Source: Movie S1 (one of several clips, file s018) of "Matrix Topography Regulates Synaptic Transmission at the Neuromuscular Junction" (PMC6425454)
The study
The authors grow mouse skeletal myotubes, from primary or C2C12 myoblasts, on Matrigel-coated poly(urethane acrylate) substrates that are flat or carry grooves 200 or 1600 nm wide. Neural stem cells from mouse brain cortex are plated on top as neurospheres and co-cultured for about 7 days; control cultures have myotubes only. They ask how substrate topography bears on the neuron-muscle interface.

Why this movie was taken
It belongs to the functional tests, in which cultures are filmed while glutamate (an excitatory neurotransmitter) or curare (a blocker of acetylcholine receptors) is added. The file has no descriptive caption, so the cell type, groove width, compound and presence of neural cells are unsure. Single panel, transmitted light on an inverted microscope, no fluorescent marker. The paper gives 30 frames per second; many frames are repeats. The clock at top right appears to run from 0 to about 50 s. No scale bar; the time of addition is not stated.

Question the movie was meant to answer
Do the myotubes move during the recording, where, and does any movement change over time?

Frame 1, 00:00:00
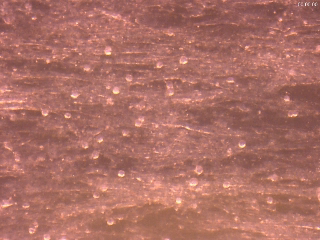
Skeletal myotubes form this culture: myoblasts align, fuse into long multinucleate cells and assemble sarcomeres along their length. The faint, roughly parallel refractile edges suggest a dense sheet of them sharing one long axis, as expected if grooves guided the myoblasts before fusion, although crowded myotubes also align locally on flat surfaces, so the substrate stays open. Individual borders and striations are not resolved, and the darker patches are probably thinner or cell-poor areas. The bright round bodies scattered over the sheet are probably loosely attached cells, either unfused myoblasts, dying cells or cells shed from neurospheres; shape alone cannot decide, and no clear neurosphere is visible.

In mature muscle, motor neurons release acetylcholine onto receptors on the fibre; the resulting depolarization releases calcium from the sarcoplasmic reticulum, and the sarcomeres shorten. Glutamate would be expected to drive contraction mainly by exciting neurons that synapse on the myotubes, whereas curare would block that cholinergic step. Cultured myotubes can also twitch spontaneously without nerve input, and curare should largely spare that.

At time zero the sheet is largely continuous and still anchored, but one frame cannot show whether it is contracting. The round bodies can serve as passive markers: those riding on a shortening myotube should shift back and forth along its axis.

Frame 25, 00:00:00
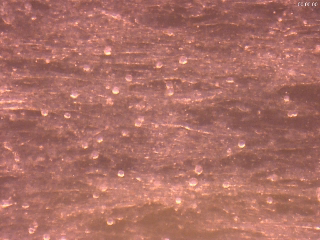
A few myotubes are probably already contracting in the first second, while most of the sheet is at rest. Before anything else shifts, the texture changes along two narrow bands that follow the myotube axis: one carries the slender, bent refractile strand in mid-sheet, and the other lies at the end of the field away from the large dark patch. Quiet stretches of sheet beside them do not change in this way. A local change confined to one myotube-shaped band is what sarcomeres shortening inside a single myotube should produce.

The round cells and refractile edges across the whole sheet then step together by a tiny, nearly equal amount along the common axis and do not return. A shortening myotube would move its own markers relative to quiet neighbours and then let them spring back as calcium is pumped into the sarcoplasmic reticulum, so this shared step fits a slight shift of the dish or stage better than muscle activity.

This stretch cannot say whether the local activity is spontaneous or nerve-driven, or whether any compound is present. Myotubes in neuron-free cultures can fire and contract on their own (PMC5095645).

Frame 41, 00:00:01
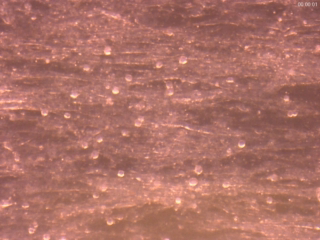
Myotube activity stays local as the clock reaches one second. The kink of the bent strand in mid-sheet moves slightly and comes back while the round cells beside it hold their places, so the movement belongs to the myotube under or along the strand rather than to the dish. The round cells across the rest of the sheet, including those beside the thinner, darker patches, keep their positions, so most myotubes are not visibly shortening.

The whole-sheet step has not been undone. A single twitch in cultured myotubes usually relaxes within a fraction of a second, so this supports a shift of the dish for that shared movement, with contraction on top of it in individual myotubes.

The image softens at the end of this interval, which hides the smallest movements. The simplest reading is a mixed sheet: a few myotubes cycle calcium out of and back into the sarcoplasmic reticulum while their neighbours rest. Whether nerve input or the muscle's own pacing sets this off is not shown.

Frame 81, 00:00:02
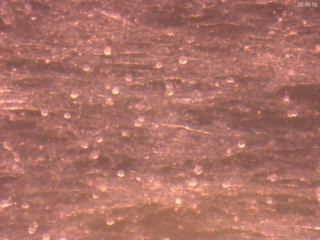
Several myotubes contract separately in the second second. A band near the margin of the field, on the opposite side of the dark patch from the granular end of the sheet, moves at about 2.6 s after lying still. The strand band in mid-sheet keeps moving back and forth, and the band next to the stacked pair of round cells moves once at about 2.3 s. The granular band is seen displaced before about 2 s and then relaxed. Each movement is tiny, at most about a twentieth of a round cell's width.

The bands move at different moments, as expected if each myotube is depolarized on its own and releases its own calcium, rather than being pulled by a common force or shaken with the dish. The border of the large dark patch and the round cells near it hold still, so the active myotubes are scattered among many quiet ones.

Such small displacements are probably due to strong adhesion to the Matrigel and to quiet neighbours, which would make most contractions nearly isometric. Neither the trigger nor the presence of a compound is visible.

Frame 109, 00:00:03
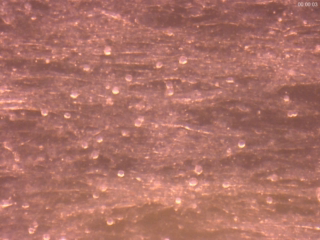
Individual myotubes continue to twitch between two and three seconds. The granular band beyond the large dark patch moves at about 3.3 s and is nearly back by the next distinct image, a third of a second later, which is the rise and fall expected when calcium is released and then pumped back. The strand band shifts at every look, and its kink rocks slightly from side to side.

The slender bent strand therefore rides on, or forms the edge of, a contracting myotube. Movement is not confined to the strand but extends through the texture along the same oblique line, which favours the edge of a myotube over a neurite lying passively across several, although a neurite bound to a moving myotube would look similar.

The round cells in mid-sheet keep their spacing, so they are poor markers here: they probably do not sit on the active myotubes. Stillness of those cells does not mean that the muscle is at rest.

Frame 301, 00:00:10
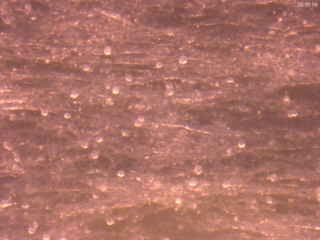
At least half a dozen myotube bands are active between three and ten seconds, each with its own timing. The strand band and the band at the end of the field away from the dark patch move at most looks. The marginal band twitches at about 4.3, 5.9 and 9.9 s and rests between. Two bands, one next to the stacked pair of round cells and a short one just beyond the dark patch, move repeatedly. The granular band lies still for about six seconds and then moves again at about 9.9 s, just before the interval ends.

The mixture of almost continuous and intermittent myotubes suggests that the membranes reach threshold independently, through intrinsic pacing or separate inputs. A common drive to the whole sheet would be expected to make them move together.

The border of the large dark patch and most round cells hold still, and no lasting shortening builds up, so these are brief contractions that relax rather than a contracture. One faint, out-of-focus body creeps slowly over the sheet and is probably floating just above it, which shows that not every body is attached. Nothing marks the arrival of a compound.

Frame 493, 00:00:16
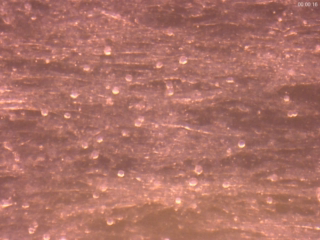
The granular band holds its displaced position for most of a second and lets go by about 10.9 s, longer than its earlier twitch. That fits several action potentials in quick succession, whose calcium releases fuse into one short hold, though a slow single relaxation would look similar. The band then lies still to sixteen seconds.

The other active myotubes keep their own pace. The strand band, the band away from the dark patch and the short band just beyond the patch move at most looks, and the marginal band twitches at about 13.2 s. The band bordering the dark patch also moves, most clearly near 15.5 s. Round cells beside the dark patch, including the touching pair, keep their spacing, so the contractions do not pull widely on the sheet.

The activity is therefore steady and patchy: some myotubes are excitable and mechanically competent while many neighbours do not move visibly. Complete block or general immaturity of the contractile machinery cannot describe this sheet. Spontaneous excitation and nerve input both remain possible.

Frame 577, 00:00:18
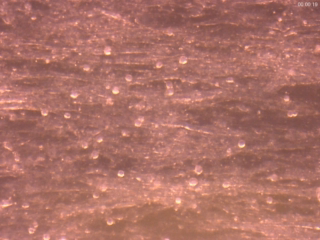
Twitching continues between sixteen and nineteen seconds. The marginal band gives two clear, single twitches about two seconds apart, at roughly 16.8 and 18.8 s, and is back at rest by the next distinct image each time. Its regular spacing is consistent with a membrane that drifts back to threshold after each action potential, although a rhythmic neuron could impose the same interval.

The strand band and the band at the end of the field away from the dark patch move at most looks. The recording has only about three distinct images per second, so their back-and-forth movement, a little over once per second, could be a faster rhythm seen slowly. The granular band stays at rest throughout.

The touching pair and the other round cells beside the large dark patch hold their positions, which confirms that the movements are local. Active and quiet myotubes lie side by side in the same medium, so differences between cells, such as maturity, excitability or innervation, probably decide which ones contract.

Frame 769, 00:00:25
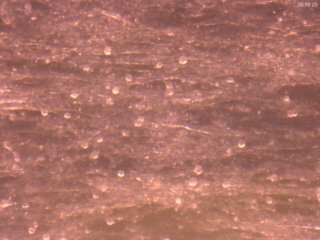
The active myotubes keep their rhythms from about 19 to 25 seconds. The marginal band twitches near 20.7, 22.7 and 25.4 s, continuing its interval of roughly two seconds, with full relaxation between. The strand band and the band away from the dark patch move at most looks. The granular band, at rest since about 11 s, starts to move again near 25.4 s, close to the marginal band's twitch, but one coincidence does not show that they are coupled.

In cultures of human muscle with rat spinal cord, innervated myotubes contracted at about 1.2 per second (PMC7599749), so a rate like that of the strand band would fit a working circuit. Myotubes in neuron-free cultures can also contract by themselves (PMC5095645), so rate alone does not reveal synapses.

Round cells along the large dark patch keep their spacing and no shortening accumulates. This is a baseline of brief, asynchronous twitches rather than a silent one. It argues against a complete curare block of a culture that depends on nerve input, but curare would spare spontaneous twitches.

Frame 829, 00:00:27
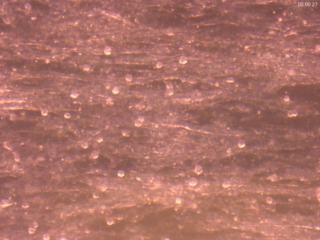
The granular band completes a twitch as this interval opens: it is displaced at about 25.7 s and at rest by 26 s. The band bordering the large dark patch, the band away from the patch and the strand band move at most looks to 27 seconds, and the band next to the stacked pair moves near 26.3 s and again at the end. The marginal band relaxes from its last twitch and stays at rest.

The round cells, the touching pair and the tapered border of the sheet keep their spacing, so the neighbouring contractions die out within one or two myotube widths. Each myotube is probably anchored along much of its length, so tension is carried into the Matrigel rather than passed sideways through the sheet.

No two bands keep the same timing, which argues against one neuron or an electrically coupled network driving them all. It leaves open separate inputs to separate myotubes, or intrinsic pacing in each. No whole-sheet change in activity marks a compound.

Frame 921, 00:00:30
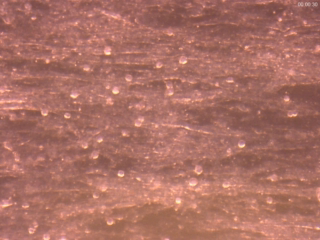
The granular band becomes busier from 27 to 30 seconds: it twitches near 29.0 and 30.3 s, after only one twitch in the preceding fifteen seconds. The marginal band twitches once, near 28.3 s, and the strand band, the band away from the dark patch and the band bordering the patch keep moving at most looks. The tip where the sheet tapers at the large dark patch neither retracts nor advances, so resting tension there remains balanced by adhesion.

The whole field also darkens slightly and evenly over this stretch, by about one percent. Muscle activity would not dim every region equally, so something has probably begun to shade the lamp, perhaps the operator reaching over the dish. That could precede the addition of a compound, but no disturbance of the medium is seen yet.

Because the granular band had already resumed near 25 s, before the dimming, its livelier pace cannot simply be attributed to an addition. Irregular bursts are common enough in this band to be its own variation.

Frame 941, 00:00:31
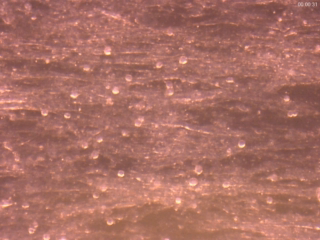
The muscle bands keep their separate activity from 30 to 31 seconds. The granular band relaxes from its last twitch, the band at the end of the field away from the dark patch is still moving, and the bands next to the stacked pair and bordering the dark patch move near the end. The marginal band rests. Round cells at the edge of the large dark patch and the touching pair hold still.

The even darkening of the field deepens quickly at about 31 s. This probably reports something passing between lamp and dish rather than a change in the cells, since quiet and active regions dim alike. If the operator is approaching to add a compound, it has not yet stirred the medium: the loose bodies do not jump.

The activity at this moment is therefore still best read as the myotubes' own baseline, with calcium release in a handful of cells at a time.

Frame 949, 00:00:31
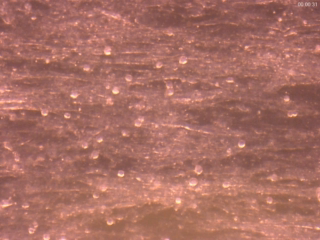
At least three myotube bands change position over this fraction of a second, the strand band, the short band just beyond the dark patch and the band bordering the patch, while the round cells between the strand and the patch hold their spacing. The strand band has therefore kept moving without a break since the recording began.

The field darkens a little further, evenly, as if the shading object were still moving in. This interval contains only one new distinct image, so it shows that the bands have moved but not whether they are shortening or relaxing. No response to a compound can be judged from it.

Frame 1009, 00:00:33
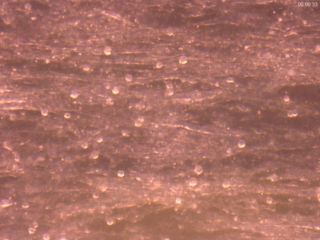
The medium is disturbed at about 32.5 s, probably by liquid being added. Two small loose bodies, one near the end of the field away from the dark patch and one in the brighter stretch of the sheet, jump within a third of a second, in the same direction. The faint out-of-focus body above the sheet is carried the same way, by more than a round cell's width. The attached round cells and the refractile edges of the myotubes stay in place, so this is flow over the sheet and not a shift of the dish. It comes when the field is darkest, nearly three percent dimmer than before, as expected if a hand or pipette shades the lamp during an addition.

The myotubes keep contracting through it. The strand band and the band away from the patch move at nearly every look, and the granular band is displaced near 33 s, starting just after the flow. The marginal band has been at rest since about 28.3 s, a longer pause than its usual two to four seconds.

Which compound was added, if any, is not shown. Adding medium alone stopped contractions for a time in another nerve-muscle culture (PMC7599749), so a pause or burst here need not be a drug effect.

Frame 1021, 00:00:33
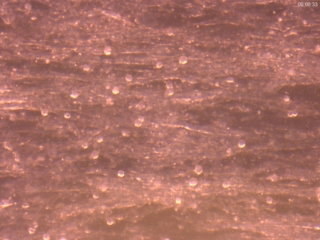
The marginal band twitches at about 33.9 s, its first contraction since 28.3 s. Its excitation and contraction therefore work after the disturbance of the medium, although a drug might not yet have reached it by diffusion. The strand band also shifts, and the band next to the stacked pair relaxes from a movement just before. The stacked pair itself keeps its tilt and spacing.

The field brightens again, evenly, as if the object shading the lamp were being withdrawn. Together with the displaced loose bodies, this makes a brief addition between about 31 and 34 s the likeliest reading.

One twitch cannot show whether the compound, if present, excites or blocks anything, and the interval holds only one new distinct image. It does show that no immediate, complete arrest of the muscle has followed.

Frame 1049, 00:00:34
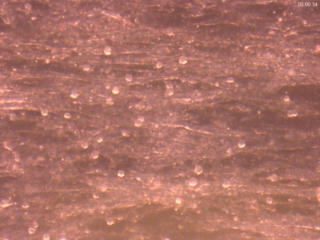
The myotubes go on twitching as the clock passes from 33 to 34 seconds. The marginal band returns to rest within about a third of a second, a complete brief twitch. The strand band shifts at every look, and the bands away from and bordering the dark patch move at most looks, while the granular band is at rest.

The loose bodies that jumped earlier stay displaced and begin to drift slowly back, as objects resting on or floating above the sheet would when the flow dies away. The field has almost regained its brightness.

Continued contraction of several myotubes a second or two after the probable addition argues against a fast, complete curare block of nerve-driven activity. It does not exclude curare, because a drug may need longer to mix and reach the receptors, and because contractions arising in the muscle itself would persist.

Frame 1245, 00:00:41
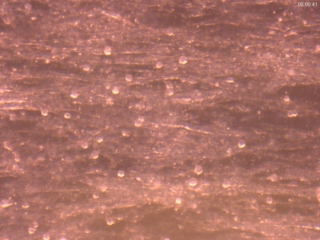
The granular band changes its behaviour during this stretch. It lies at rest from about 34 to 37.6 s, holds a contraction for most of a second near 38 s, and moves again near 39.5 and 40.5 s, a faster pace than for most of the recording so far. The marginal band twitches near 35.9, 39.5 and 41.2 s, much as before. The strand band and the band away from the dark patch continue without a break.

The granular band's burst begins about five seconds after the medium was probably disturbed. A compound that excites neurons, such as glutamate, could produce this by increasing acetylcholine release onto that myotube, but a lasting effect of the flow or the band's own irregular bursting could do the same. Since the other bands do not speed up clearly, a general excitation of the sheet is not supported.

The loose bodies keep drifting back, while the sheet's tapered border and the touching pair near the dark patch hold still, so no contracture develops. Persistent twitching nine seconds after the disturbance makes an effective block of all contraction unlikely.

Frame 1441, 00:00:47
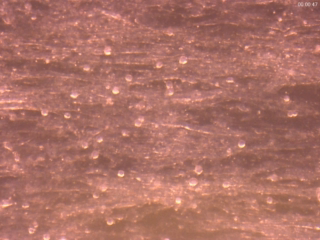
The granular band now contracts about once a second, near 41.8, 42.8, 43.8, 44.8, 46.1 and 47.4 s, and often does not return fully to rest between. Earlier in the recording it rested for up to fifteen seconds at a time, so this is a real change in that myotube's activity: its membrane is probably reaching threshold more often, and calcium release begins again before the last has been fully cleared.

The marginal band keeps close to its two-second rhythm, near 43.1, 45.1 and 47.1 s. The strand band and the band away from the dark patch carry on as before. The band bordering the dark patch, active until about 42 s, falls nearly silent. Neighbouring myotubes therefore change in opposite directions, which does not look like one drug acting equally on all of them.

The sheet's border and the touching pair hold still. Increased input to one myotube after glutamate is possible, but a matched recording with only medium added would be needed to separate it from a flow effect or spontaneous variation.

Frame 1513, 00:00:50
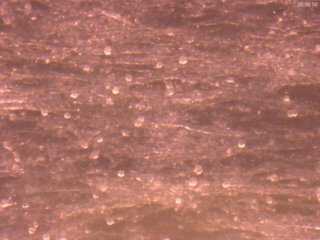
The active myotubes are still contracting at the end of the recording. The granular band moves near 48.4 s and again from 49.4 s, the marginal band near 48.7 s and in the last image, and the strand band and the band away from the dark patch at most looks. The band bordering the patch remains quiet. The round cell and touching pair beside the dark patch and the sheet's tapered border keep their places, so the sheet stays anchored and no contracture or detachment follows.

Across the clip, about seven narrow bands, each probably one myotube or a small bundle, have twitched on independent rhythms among a mostly still sheet. Activity persisted through the probable addition near 32 s. The clearest change over time is the granular band's shift from occasional twitches to about one per second, beginning near 38 s.

This excludes a complete arrest of contraction within the eighteen seconds recorded after the disturbance. Whether the movement is nerve-driven, and whether the compound was glutamate, curare or neither, is not shown. Blocking acetylcholine receptors, with a medium-only control, would help separate these.

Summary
Skeletal myotubes form when myoblasts fuse and assemble sarcomeres. Depolarization releases calcium from the sarcoplasmic reticulum, the sarcomeres shorten, and calcium reuptake relaxes them. In this movie the faint parallel edges suggest a dense, aligned sheet. Most of it stays still, but about seven narrow bands along the common axis, each probably one myotube or a small bundle, twitch repeatedly. The movements are tiny, at most about a twentieth of a round cell's width, and die out within one or two myotube widths, probably because adhesion holds the cells nearly isometric.

The bands keep different rhythms. The one carrying the bent strand and one away from the large dark patch move at most looks; a marginal band twitches often at two-second intervals, with longer pauses. A shared step in the first second fits a shift of the dish. The field dims evenly from about 27.6 s, is darkest near 32.5 s and recovers by about 35 s. Near 32.5 s loose bodies jump together while the sheet stays put, so liquid was probably added then. Twitching continues, and the granular band beyond the dark patch becomes much more active from about 38 s.

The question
The myotubes do move: locally, in scattered bands, from the start to 50 s. Most bands change little over time. The granular band goes from about seven movements in the first 37 s to about one per second, while the band bordering the dark patch falls nearly silent after about 42 s. The images near 16.8 and 18.8 s (marginal twitches), 32.3 and 32.6 s (disturbed medium) and 38 to 48 s (granular band) show this best.

The movie answers where and when, but not why. Persistent twitching rules out a complete arrest within eighteen seconds of the probable addition. It does not identify glutamate or curare or show nerve drive: myotubes in neuron-free cultures can contract on their own (PMC5095645), and adding medium alone can alter contraction (PMC7599749). With about three distinct images per second, brief twitches are missed and fast rhythms may look slower.

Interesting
1. Myotubes lying close together twitch out of step. Separate intrinsic pacing or separate inputs could explain this; a single common drive is unlikely. I am confident of the asynchrony, not of its cause. Calcium imaging at a higher frame rate, before and after blocking acetylcholine receptors, would help.

2. The granular band's activity rises about five seconds after the medium is disturbed. Excitation of a neuron by glutamate, mechanical stimulation by flow, or ordinary bursting are all possible; it had already begun twitching again near 25 s. Confidence in the rise is high and in a drug effect low. Repeats with medium only would test it.

3. The bent strand rocks with a band of moving texture along the same oblique line. It is probably the edge of a contracting myotube, though a neurite attached to one remains possible; confidence is moderate. Staining for βIII-tubulin and myosin heavy chain, with bungarotoxin to label acetylcholine receptors, would identify it.

